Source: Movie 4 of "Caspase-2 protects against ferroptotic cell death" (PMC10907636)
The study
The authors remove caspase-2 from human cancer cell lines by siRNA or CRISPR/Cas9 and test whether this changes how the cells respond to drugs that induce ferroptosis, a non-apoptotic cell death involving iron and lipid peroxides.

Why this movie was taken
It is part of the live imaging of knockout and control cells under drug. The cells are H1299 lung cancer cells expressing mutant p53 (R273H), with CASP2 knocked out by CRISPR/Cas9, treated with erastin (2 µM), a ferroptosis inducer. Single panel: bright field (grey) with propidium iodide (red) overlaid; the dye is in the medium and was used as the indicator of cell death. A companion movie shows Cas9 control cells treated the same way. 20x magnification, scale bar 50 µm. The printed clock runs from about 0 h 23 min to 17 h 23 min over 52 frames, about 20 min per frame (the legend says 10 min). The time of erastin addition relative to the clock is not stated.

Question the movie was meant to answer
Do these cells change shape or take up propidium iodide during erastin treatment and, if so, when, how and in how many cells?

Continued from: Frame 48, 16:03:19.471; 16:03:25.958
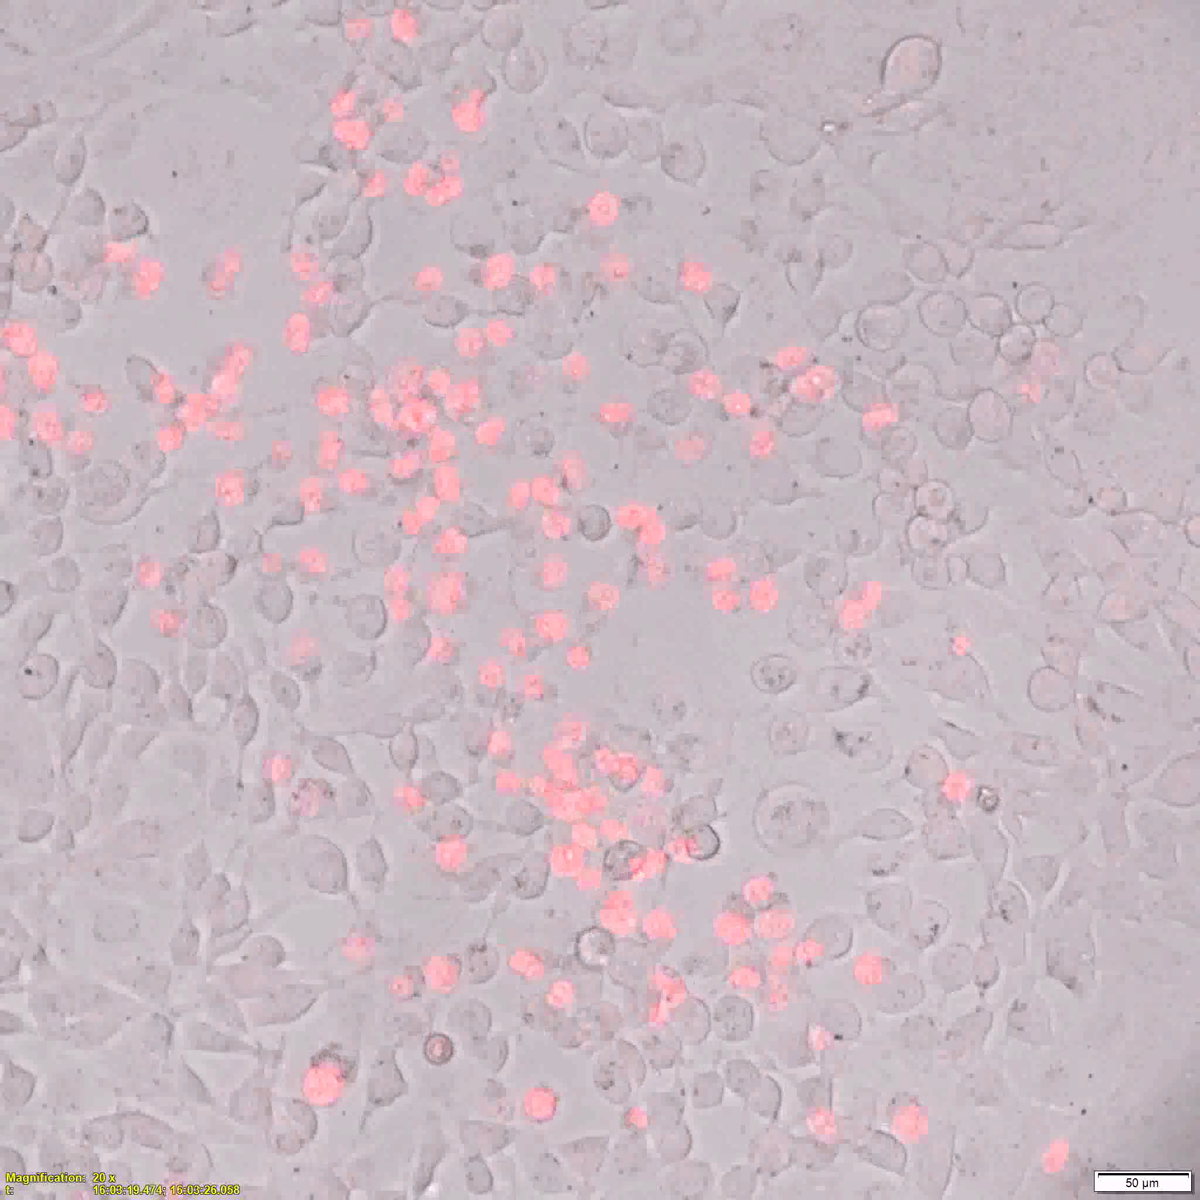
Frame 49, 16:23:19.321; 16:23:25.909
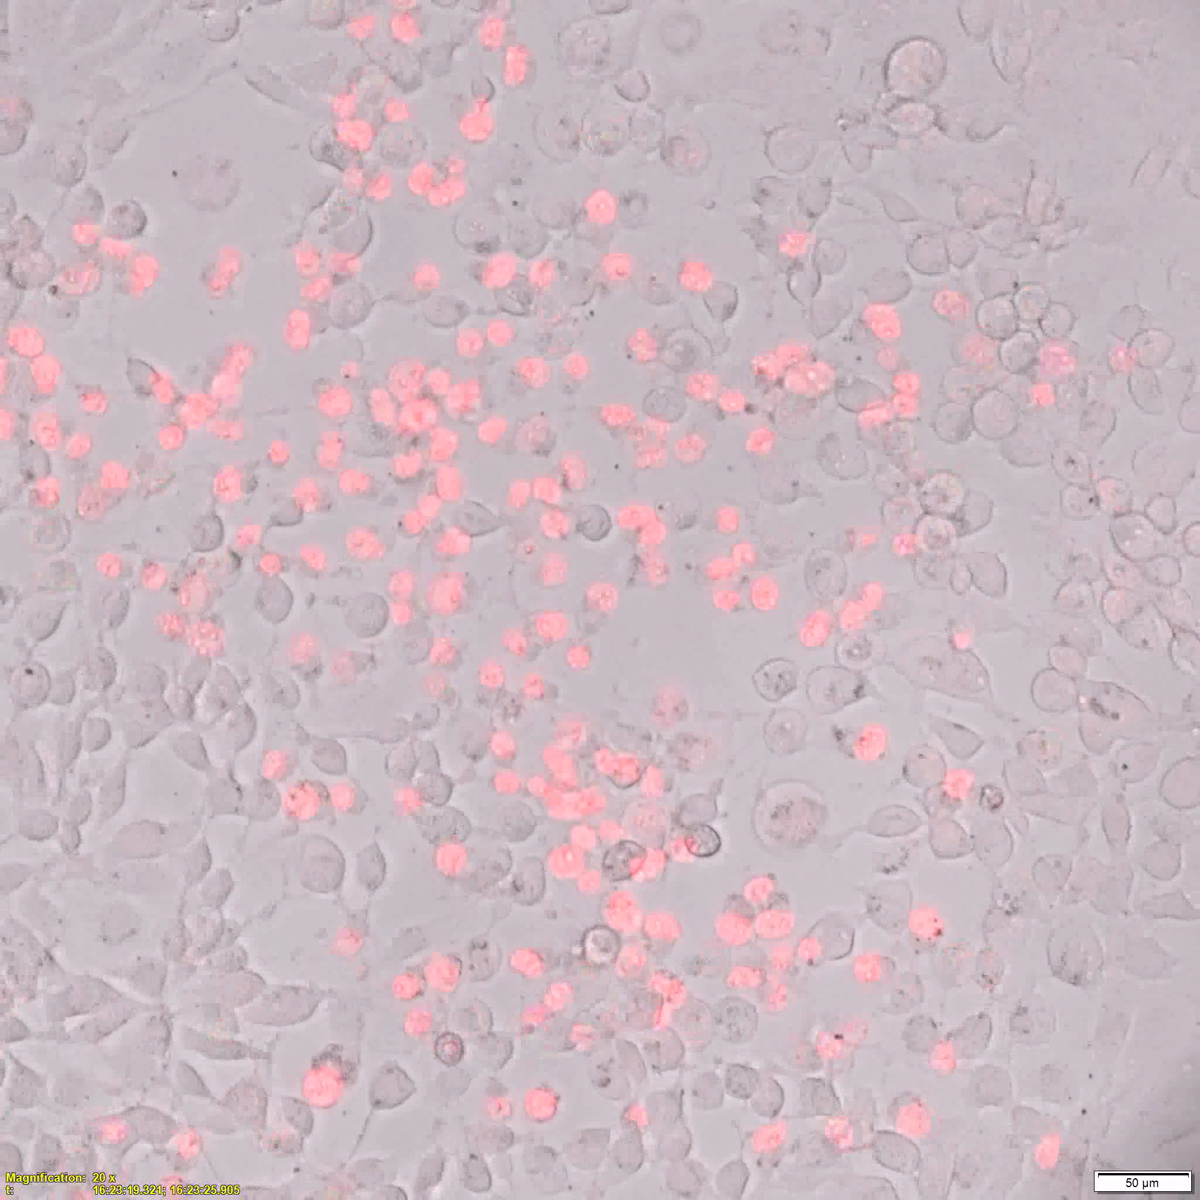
Membrane rupture is now gaining pace: about 45 to 50 more caspase-2 knockout cells stained strongly with propidium iodide in these 20 min, against roughly 30 to 35 in the previous interval, for about 170 to 180 in all. The right side, which rounded well before this, is now contributing. A swollen, dye-free cell on the right flank of the upper focus became a compact, bright body within 20 min, and two pale rounded cells below it did the same. Ballooning there ended in rupture, probably as peroxidised membranes lost control of ions and volume.

A faintly speckled, granular cell left of the lower focus also became bright, supporting the sequence from partial to full dye entry. Deaths at the left, top and bottom margins show many regions failing together, yet most new deaths still lie close to earlier ones, so local spread and each cell's own limit may both act.

Swelling sets no fixed deadline, however: the balloon-like cell at upper right still excludes strong dye. The one beside the lower focus has begun to admit a trace, about two hours after it swelled. Much of the lower-left sheet remains unstained as spindles and flat cells.

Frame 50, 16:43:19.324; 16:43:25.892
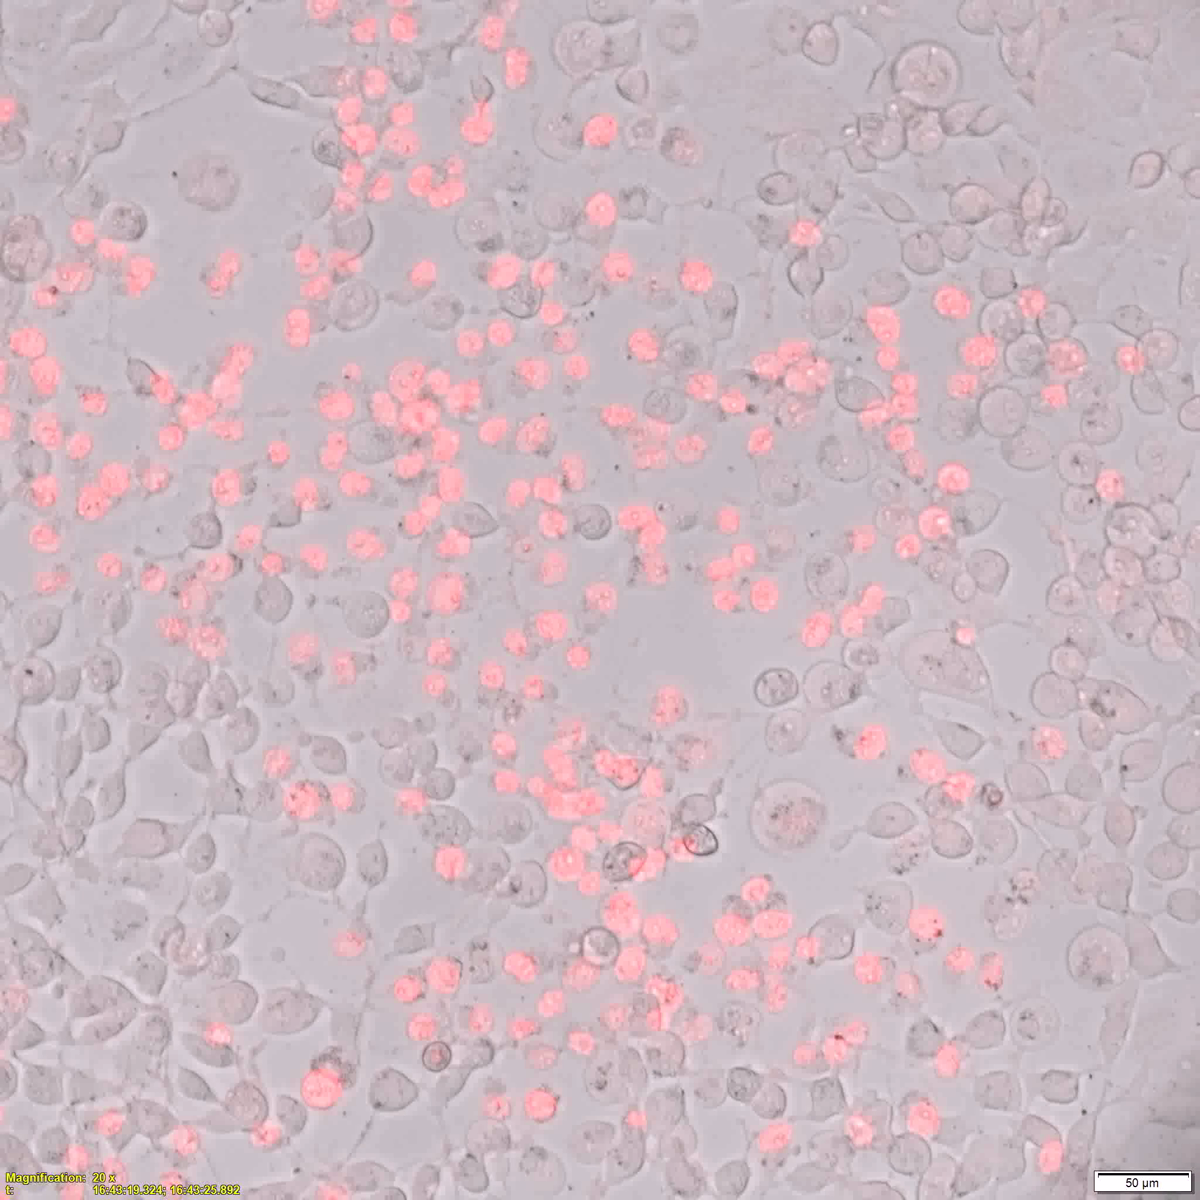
Membrane rupture continues at about the same pace, with roughly 40 to 50 more caspase-2 knockout cells staining strongly for propidium iodide in 20 min, for about 210 to 230 in all. The right side supplies many of them: two touching round cells that were only speckled are now bright, as is a faintly tinted neighbour of the rounded cluster above them. Partial dye entry thus often becomes full leakage within one interval, probably as small membrane lesions enlarge.

The lower-left sheet, largely spared until now, has several newly stained cells among unstained spindles, well away from the main foci. Those look like cells reaching their peroxide limit separately. Across the whole field, however, half of the new deaths lie within about 25 µm of an earlier one, slightly closer than a random order would give, so local spread could still contribute.

Shape loss is still recruiting cells: a granular cell at lower right has rounded into a balloon without strong dye. The balloon-like cell at upper right also holds out, as does a large, still-spread cell right of centre, while the one beside the lower focus admits only a little more dye, so resistance varies widely.

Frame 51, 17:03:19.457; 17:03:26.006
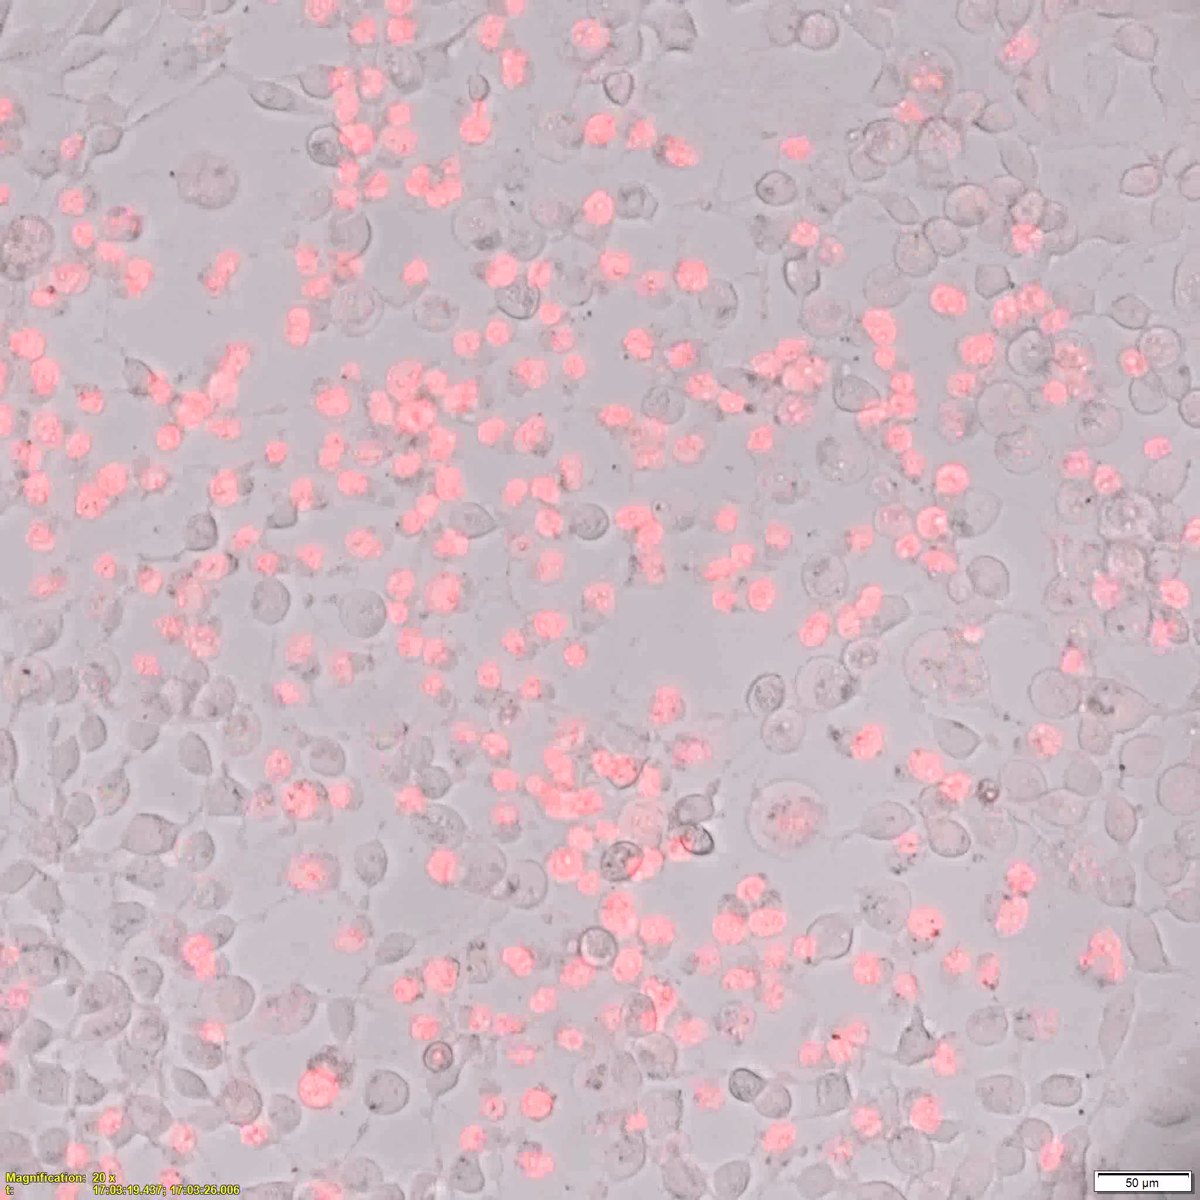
Membrane rupture is now catching the swollen holdouts: about 30 to 55 more caspase-2 knockout cells stained for propidium iodide in 20 min, for roughly 240 to 285 in all, depending on whether partly stained cells count, so the pace is broadly unchanged. The balloon at lower right, newly formed last time, has already collapsed into a compact, stained body, and the one at upper right now has dye in its centre. The long-resistant balloon beside the lower focus keeps its outline, but its interior is clearly more stained, probably from limited leakage before full failure. The delay between swelling and dye entry thus ranges from about 20 min to two hours or more.

Rounded cells in the crowded right-edge group have begun to stain, several only partly, and a few large cells at lower left stained apart from existing deaths. New deaths no longer lie closer to stained cells than chance would place them, which fits separate thresholds better than one front, although few cells are now far from a dead one. The large spread cell right of centre and many lower-left spindles exclude strong dye, so death remains incomplete.

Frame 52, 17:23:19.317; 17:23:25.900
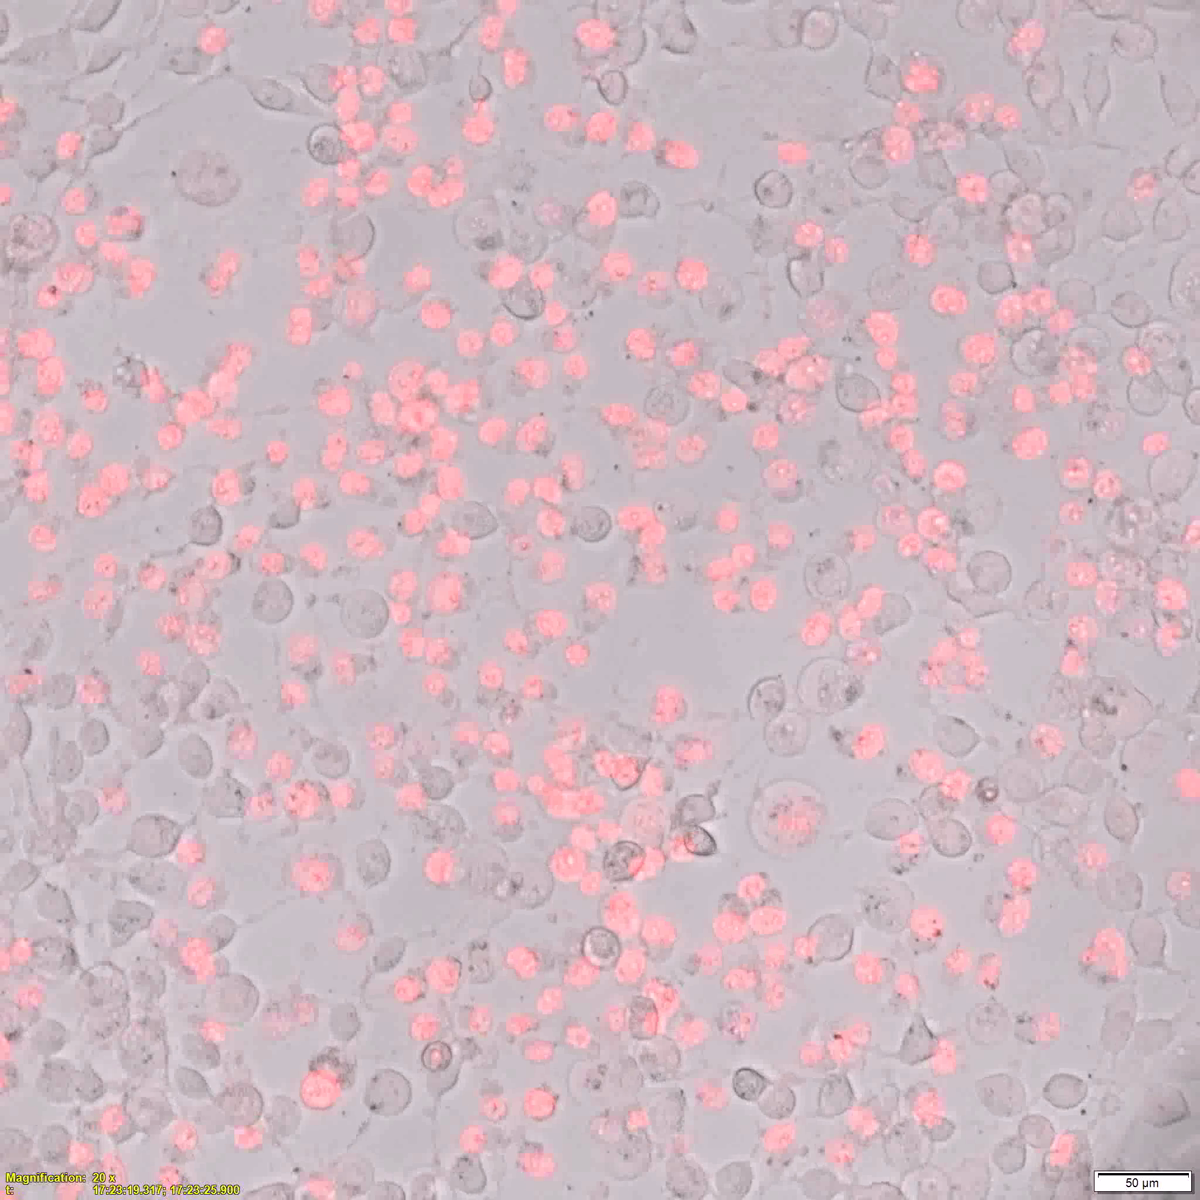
The caspase-2 knockout cells are still losing membrane integrity: roughly 20 to 45 more stain for propidium iodide, for about 260 strongly stained and 330 including partly stained cells, so the pace is no faster and perhaps slightly slower. Several pale, swollen cells on the right collapsed into compact, stained bodies within 20 min, so swelling again ends in rupture. The large holdout right of centre gave way to a tight cluster of stained lumps, suggesting a multinucleate or lobed-nucleus cell, though fragmentation is possible. The balloon beside the lower focus remains only partly stained after about an hour of gradual dye entry, so its leakage is slow. New deaths at the right edge and among the lower-left spindles remain scattered, which allows both separate thresholds and local spread.

Over the movie, these cells stayed mostly intact and divided for more than 12 h, then rounded, often swelled and ruptured in large numbers within about 3 h. That delay fits gradual loss of peroxide defences, but lipid peroxidation was not measured. Many cells still exclude dye, and this movie alone cannot show what caspase-2 loss contributes.

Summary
Erastin blocks the cystine importer xCT. From other work, glutathione then falls, GPX4 can no longer clear lipid peroxides, and iron-driven peroxidation breaks the plasma membrane. Propidium iodide reports only that last step.

From 0:23 to about 12:03 these caspase-2 knockout cells stayed mostly spread and sealed, and many completed mitosis. Around 12:03 two central cells drew in, and by 14:03 on the printed clock two foci of about eight to ten stained cells had formed. Shape loss ran ahead of rupture: cells contracted, rounded or ballooned, often 20 to 60 min before staining, although some took two hours or more. Stained cells rose from about 20 at 14:03 to 35 at 14:43, 75 at 15:23, 175 at 16:23 and 260 to 330 at 17:23, the range depending on whether partly stained cells count. Death began in clusters and became widespread as the right side and the lower-left sheet joined. This long delay and late collapse fit gradual exhaustion of peroxide defences, but neither glutathione nor peroxidation was measured.

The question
Yes to both. The cells lose their spread shape, then take up propidium iodide. The frames at 0:23 and 9:43 show a largely intact sheet with no strong nuclear staining. At 14:43 about 35 cells are stained among rounded neighbours, and at 16:23 and 17:23 about 175 and 260 to 330 are. The final count is perhaps half the cells in view or a little more, a rough estimate because cells overlap and some move or detach.

In the companion Cas9 movie, over almost the same printed clock, the sheet stays spread and only about six or seven cells stain by 17:25. The mass death is therefore associated with caspase-2 loss. The paper's unlabelled movies differ in the same direction: knockout cells shrink and round across nearly the whole field, earlier on their own clock, while Cas9 cells die mainly in one patch.

The movie answers clearly when and how on its own clock, and approximately how many. It does not give time since erastin addition or prove ferroptosis, and one field per condition cannot establish the size of the caspase-2 effect; that needs replicates, re-expression and a ferroptosis inhibitor.

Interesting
1. Death starts in two foci, then spreads widely. Until about 16:43 new deaths lay closer to already stained cells than a random order of death would place them (about 35 against 140 µm at 14:03, and 30 against 43 µm at 16:03); afterwards they did not. A signal may pass between neighbours, as in published ferroptotic waves (PMC11639682), but patches of equally vulnerable cells would look alike. I am confident of the pattern, unsure of the cause. A lipid-peroxidation reporter and mixing with ferroptosis-resistant cells would test it.

2. Shape loss does not fix the time of rupture. The granule-ringed cell, or its parent, survived an early collapse but stained by 16:03 after a later one. The balloon beside the lower focus let in dye only gradually, from about two hours after swelling, and was still partly stained at 17:23. Membrane repair or lesion size may differ; in other cells osmoprotectants delay ferroptosis and ESCRT-III modulates its pace (PMC8167089). I am fairly confident of the variation; osmotic protectants, calcium imaging and ESCRT-III or NINJ1 knockdown could probe it.

3. Some very large cells divided untidily before the death wave, then respread, and a large late-dying cell left several stained lumps. Polyploidy is possible, since caspase-2 restrains it in other systems, but that route works through p53 (PMC5287111), which is mutant here. Confidence is low; labelled histones and DNA content in knockout and control cells, without erastin, would test it.

